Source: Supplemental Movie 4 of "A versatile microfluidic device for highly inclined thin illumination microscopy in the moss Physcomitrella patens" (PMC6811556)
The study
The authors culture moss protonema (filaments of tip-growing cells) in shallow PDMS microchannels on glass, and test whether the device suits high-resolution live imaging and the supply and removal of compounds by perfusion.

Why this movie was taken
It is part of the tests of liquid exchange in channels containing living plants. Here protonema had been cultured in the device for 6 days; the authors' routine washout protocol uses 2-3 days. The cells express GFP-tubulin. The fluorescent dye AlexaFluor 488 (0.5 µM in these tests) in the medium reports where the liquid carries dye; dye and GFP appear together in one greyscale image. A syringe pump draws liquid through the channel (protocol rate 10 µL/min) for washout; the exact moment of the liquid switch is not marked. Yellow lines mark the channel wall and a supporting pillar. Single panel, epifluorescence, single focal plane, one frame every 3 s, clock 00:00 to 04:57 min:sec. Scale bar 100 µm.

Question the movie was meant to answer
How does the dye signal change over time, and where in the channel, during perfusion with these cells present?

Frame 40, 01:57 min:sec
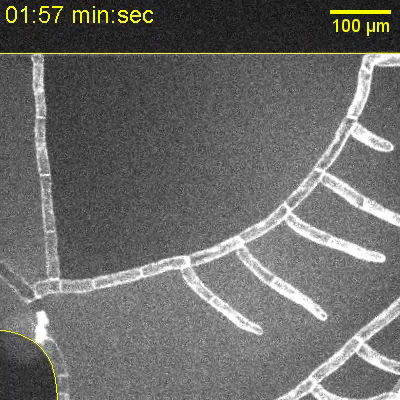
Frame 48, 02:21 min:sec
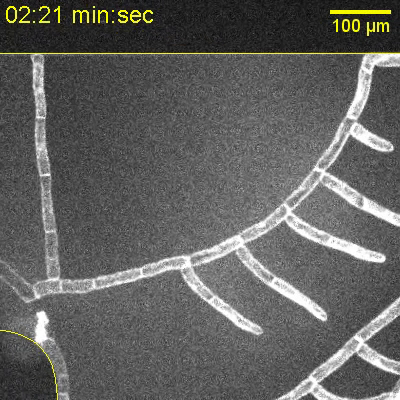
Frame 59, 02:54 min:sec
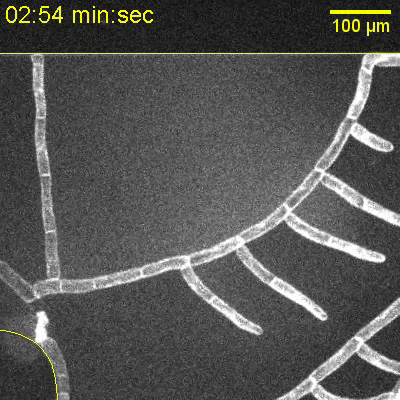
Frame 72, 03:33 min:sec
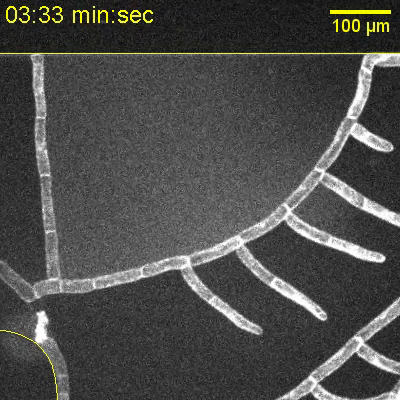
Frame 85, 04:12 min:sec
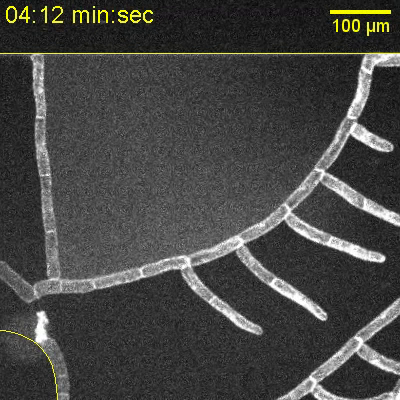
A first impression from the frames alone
Cells of the upright filament meet more dye on the pocket side after washout has begun outside, so their two flanks are exposed out of phase. Seen: the left of the pocket is darkest while the open medium is fully dyed. It holds steady or gains slightly while the open medium empties, and ends brighter than the medium across the filament. The dye maximum moves from the curved filament (about 02:21) to the lower middle and left (about 04:12). Inference: one file of cells separates two media with opposite histories, and a drug pulse would reach inner cell flanks late and linger. This goes beyond slow exchange, because neighbouring cells and the two sides of one cell would get different doses and timing, which could bias polarity or branching in a perfusion experiment.

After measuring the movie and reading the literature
Moss filament separates fast and slow-washing liquid
In one overgrown moss culture chamber, one row of cells acts as a leaky fence: dye on its open side washes away within minutes while dye in the sheltered pocket on its other side arrives late and stays, although a second filament in the same view does not do this.

No drug was given and no cell response was measured here, so unequal dosing of cells remains a conjecture. What can be tested is where the dye was.

A six-day moss culture has fenced off a corner of the channel. Across the upright filament, dye on the open side peaks at frames 28-31 and drains from 111 to 42 grey levels, while dye on the pocket side starts lower, climbs to about 75 and stays. The order reverses once, at frame 50-51 (about 02:30), in 7 of 7 full segments along the filament. The pocket side peaks late, at frame 71-83 raw or 82-91 after stray-light removal. Drift is negligible, and neither light reference shifts the crossing. Two softenings follow. The late gain is seen raw in only 3 of 7 segments; elsewhere the pocket simply holds, and a gain appears only after haze correction. And both sides rise together until about frame 30, so the histories are shifted rather than opposite throughout.

The maximum sweeps through the pocket from right to left, and the upper-right end clears first. A diffusion model gives a late peak of the right order, but the best fit is slower than free dye, needs a leak and still overshoots. Diffusion and seepage cannot be told apart.

The effect does not generalise even within this view. Beside the lower-right filament, medium inside the arc and medium on the open side peak together at frames 30-31 and clear together. So the count is one filament of two. A filament is not enough; presumably the pocket must be well closed off, which is inference. In the sparse control, Movie 3, the two sides clear within one frame of each other, and only a nook by the pillar lags by two.

The paper gives the cause: overgrowth partly blocks flow and spoils washout, with this movie as evidence. I found no comparison of the two flanks. Supplementary Fig. 2, the nearest plot, could be read only as a legend because its file would not open as a figure. Root-chip work already uses a root as a wall between two media, with root hairs answering to their own side. What is left is a measured, accidental, time-shifted version across one file of moss cells: useful caution to experimenters, modest as biology.

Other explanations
1. Illumination or display drift (about 0.03). For: PDMS and pillar signals rise and fall by several levels, frames 1-6 jump everywhere. Against: from f27 to f99 the open side loses 69 levels while the pocket side stays within about 3; crossing unchanged by two corrections.

2. Scattered or out-of-focus light making up the pocket signal (about 0.05). For: early pocket light may be partly haze, and the late gain depends on how haze is removed (4 of 7 segments flat or slightly falling raw). Against: pocket stays high when the open side is near stray level, with a step at the filament.

3. Slow seepage flow instead of diffusion (about 0.4). For: fitted D is below free-dye value, leak improves fit, and the upper right clears early. Against: smooth broad gradients. Not separable; no flow tracer.

4. Dye crossing at the upright filament (minor part). For: a weak leak lowers RMS from 3.35 to 2.87. Against: the pocket flank stays high after the open side empties and the time wave comes from the right.

5. Wall-bound dye or autofluorescence (<0.03). Against: signal lies in medium 10-50 px from the cells.

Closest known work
Nearest: PMC8579190 (opened, passages), a review that includes this device. Of the dual-flow RootChip it says a root confined at channel height "serves as a wall between the two flow streams", and root hairs respond to their own side. Same: a plant organ as barrier with different media on its two sides. Differs: designed and steady, multicellular root, two inlets.

PMC6811556 (source, opened): same movie and cause; no flank-by-flank timing.

PMC9871814 (opened, passages): bi-directional dual-flow RootChip, dyes stay on their own side of the root; same differences.

PMC12944216 (opened, passages): P. patens colonies in 35 or 50 um chambers, fluorescein to verify timing, all cells said to be stimulated equally and simultaneously; no pocket in the passages read.

Left as new: timings and size of an accidental, time-shifted separation across a one-cell-wide moss filament, in one case. Searches on blocked channels, stagnant pockets and hyphae gave no closer title.

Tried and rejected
- Generality: the lower-right filament and its arc were tested and failed to show the effect.
- Drift <=0.15 px; two stray-light references leave the crossing unchanged.
- First 1D diffusion run was unstable at high D and discarded; replaced by the 2D run.
- Filament-edge brightness (open 142 -> 183 -> 141, pocket 125 -> 171 -> 144 at f4, f28, f98) fits a reversal but mixes GFP and blur, so not used.
- Several outer samples on the curved filament fall on side branches; only x=100-150 used for the inside/outside end values.
- Not runnable: drug pulse, cell response (too coarse for microtubules), flow tracer, second 6-day culture.

